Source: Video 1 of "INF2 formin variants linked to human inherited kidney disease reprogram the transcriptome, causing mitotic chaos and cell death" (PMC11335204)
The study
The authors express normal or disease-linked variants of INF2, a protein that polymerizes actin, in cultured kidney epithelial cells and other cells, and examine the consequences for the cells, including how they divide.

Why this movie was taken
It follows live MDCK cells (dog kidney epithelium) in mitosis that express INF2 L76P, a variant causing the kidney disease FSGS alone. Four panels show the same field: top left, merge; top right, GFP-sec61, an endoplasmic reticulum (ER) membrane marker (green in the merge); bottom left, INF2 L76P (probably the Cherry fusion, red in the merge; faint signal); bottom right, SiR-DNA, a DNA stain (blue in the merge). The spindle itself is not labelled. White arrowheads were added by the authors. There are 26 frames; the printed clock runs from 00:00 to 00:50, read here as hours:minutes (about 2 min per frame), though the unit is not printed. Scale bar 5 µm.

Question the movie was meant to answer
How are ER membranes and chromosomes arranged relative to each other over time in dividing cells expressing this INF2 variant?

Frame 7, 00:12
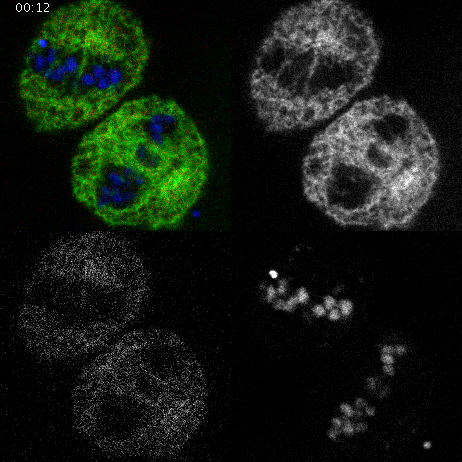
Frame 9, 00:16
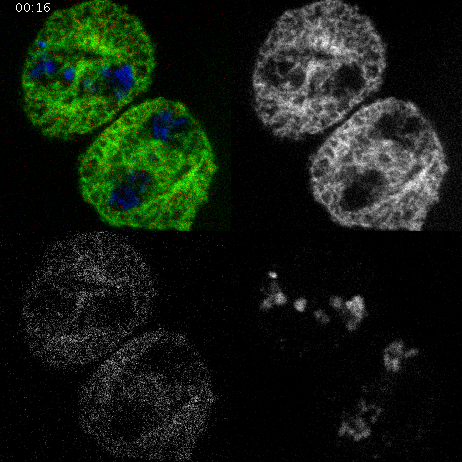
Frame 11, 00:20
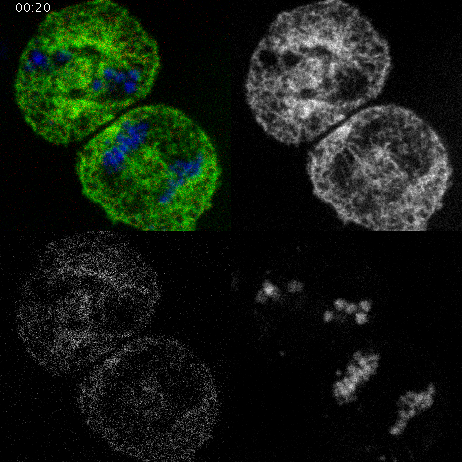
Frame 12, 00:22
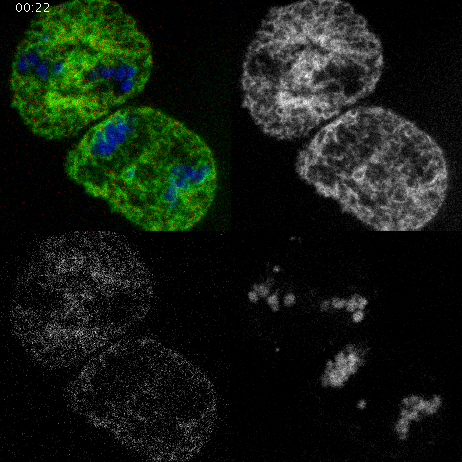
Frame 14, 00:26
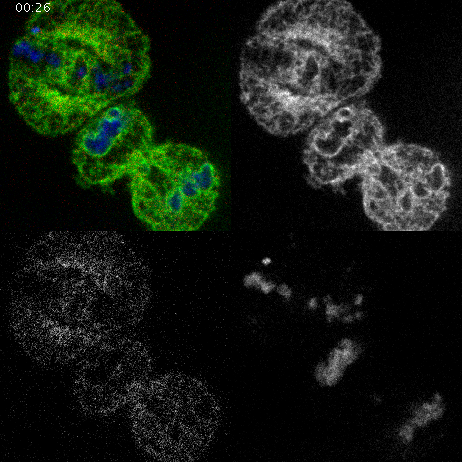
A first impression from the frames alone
The lagging DNA spot has a complete ER ring before the main chromosome sets do. Seen: a small bright sec61 ring, about 1 µm across, coincides with a single DNA spot at 00:22. At that time the two main sets lack comparable rims. The near set gains one at 00:24. Established: in normal cells, envelope assembly on lagging chromatin in the midzone is often delayed or incomplete compared with the main chromatin. Inference: early wrapping here suggests that ER already present in the spindle captured the chromosome before anaphase, in contrast to ordinary envelope formation. Easier closure around a small object is an alternative.

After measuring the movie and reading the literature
Stray chromosome's membrane ring closes slightly early
In one dividing cell with a disease-linked INF2 protein, a stray chromosome is encircled by ER membrane when the two large chromosome sets are only partly coated, but they catch up within one two-minute frame, as expected if a small object simply finishes closing first.

What could not be tested comes first. There is no z-stack, no wild-type ER control, and the stray chromosome cannot be followed back in time. The claim rests on 1 spot in 1 cell and one informative frame.

As a cell finishes dividing, ER membrane wraps each chromosome set to build new nuclei; a chromosome left between the sets often becomes a micronucleus. The first reader saw such a chromosome ringed before the main sets, and proposed that ER in the spindle had captured it.

The ring is there. At 00:22 a DNA spot about 1 µm wide sits inside a bright sec61 rim. Its outline is fully covered, against about a quarter for random placements (p = 0.03, uncorrected). Two of twelve sectors are weak, so complete closure is not proven. At 00:24 it is a clean circle by eye, though stricter brightness tests do not reach significance.

The contrast is weaker than stated. Neither main set's coverage beats chance at 00:22, and both do at 00:24. But wrapping of the near set has begun: its rim-to-outside ratio goes from about 1.0 to 1.6 to 1.9 over three frames, and over a third of its edge, cut into spot-length pieces, is already as covered as the spot. The far set does lag at 00:22. The lead is at most about two minutes.

Capture before anaphase is not supported. Chromosomes in the ER-invaded spindle sit in ER-bordered holes, but 0 of 9 testable spot-frames show a rim beyond chance. The spot is absent at 00:20, and in-plane DNA jumps 2.6-fold just before.

Video 3 gives no consistent repeat. By eye, rings appear together between 00:14 and 00:16. By coverage, 2 of 6 other bodies score above the main mass at 00:14, in dense ER without a visible ring, while 4 score below; at 00:16 two of three small bodies score below it.

The premise also needs correcting. Delay on lagging chromosomes was reported with pore and lamin B markers; the review PMC7289584 reports near-normal timing for membrane itself. PMC9066052 already shows ER-sheathed misaligned chromosomes becoming micronuclei. The source paper says ER envelops scattered chromosomes and prints the 24-min frame with the ring, without comment on order.

Verdict: a real ring with a small, unreplicated lead. That a small object closes sooner is the likeliest cause, but it is inferred. Low interest without fast 3D imaging and controls.

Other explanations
1. ER captured this chromosome before anaphase (first reader): about 12%. For: single chromosomes sit in ER-bordered holes at 00:04-00:12 in the same cell and at 00:26-00:32 and 00:50 in the other; coverage at 00:04-00:08 reaches 0.64-0.84. Against: 0 of 9 testable pre-anaphase spot-frames exceed chance at p < 0.05 (p = 0.13 to 1.0), and profiles mostly rise gradually to the surrounding ER. The upper-cell spot at 00:50 scored 1.00, but its null was invalid (the test region fell on background), so it does not count either way. The small-outline test has limited power, and the spot is not traceable to any of these.
2. Single-section effect: main sets better wrapped above or below, or the 00:22 ring a slice through an open sleeve. About 30%, and compatible with the best explanation. For: the section changed shortly before. Against: both sets change together by 00:24. Z-stacks would decide; none exist here.
3. Chance ER mesh around the spot at 00:22: about 3-5%. For: p is only 0.03 and uncorrected. Against: the ring is again around DNA at 00:24.
4. INF2 L76P drives the wrapping: untested. INF2 signal at the ring is 25.6 versus 18.2 nearby at 00:22 (about 2 SEM) and 20.4 versus 19.7 at 00:24, so no consistent enrichment.

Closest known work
Nearest: PMC7289584 (opened), a review that describes Liu et al. by some of the same authors. Same: nuclear membrane forms on lagging chromosomes with near-normal timing. Differs: other cell lines, no INF2, no slight lead in the passages I read. It also summarises Afonso et al. (delay, by nucleoporins and lamin B) and Karg et al. (no obvious delay on intact laggards). I tried one id for the Liu et al. paper; it was not in the open collection.
PMC9066052 (opened): misaligned chromosomes beyond the spindle zone are ensheathed by GFP-Sec61β ER before anaphase and often become micronuclei. Differs: not midzone laggards; wrapping order at exit not found.
PMC5814256 (opened): laggards assemble lamin A/C but not pores; fixed cells.
PMC8605325 (opened): midspindle laggards carry fewer Nup133 foci; not ER timing.
PMC11431639 (search result only): INF2 variants alter ER shape in HeLa.
PMC7773337 (search result only): LAP1 imbalance leaves membrane on mitotic chromatin.
Left as new: only a possible lead of up to one frame, in 1 spot.

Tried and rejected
Absence of rims on the main sets at 00:22: rejected for the near set. Backward tracing of the spot: impossible. Tight ring around single chromosomes before anaphase: 0 of 9 testable spot-frames significant; one further test invalid. INF2 enrichment: not consistent. Consistent small-body lead in Video 3: not found, though 2 of 6 bodies scored above the main mass at 00:14. My first statement that Video 3 is simply synchronous was based on profiles and has been narrowed.

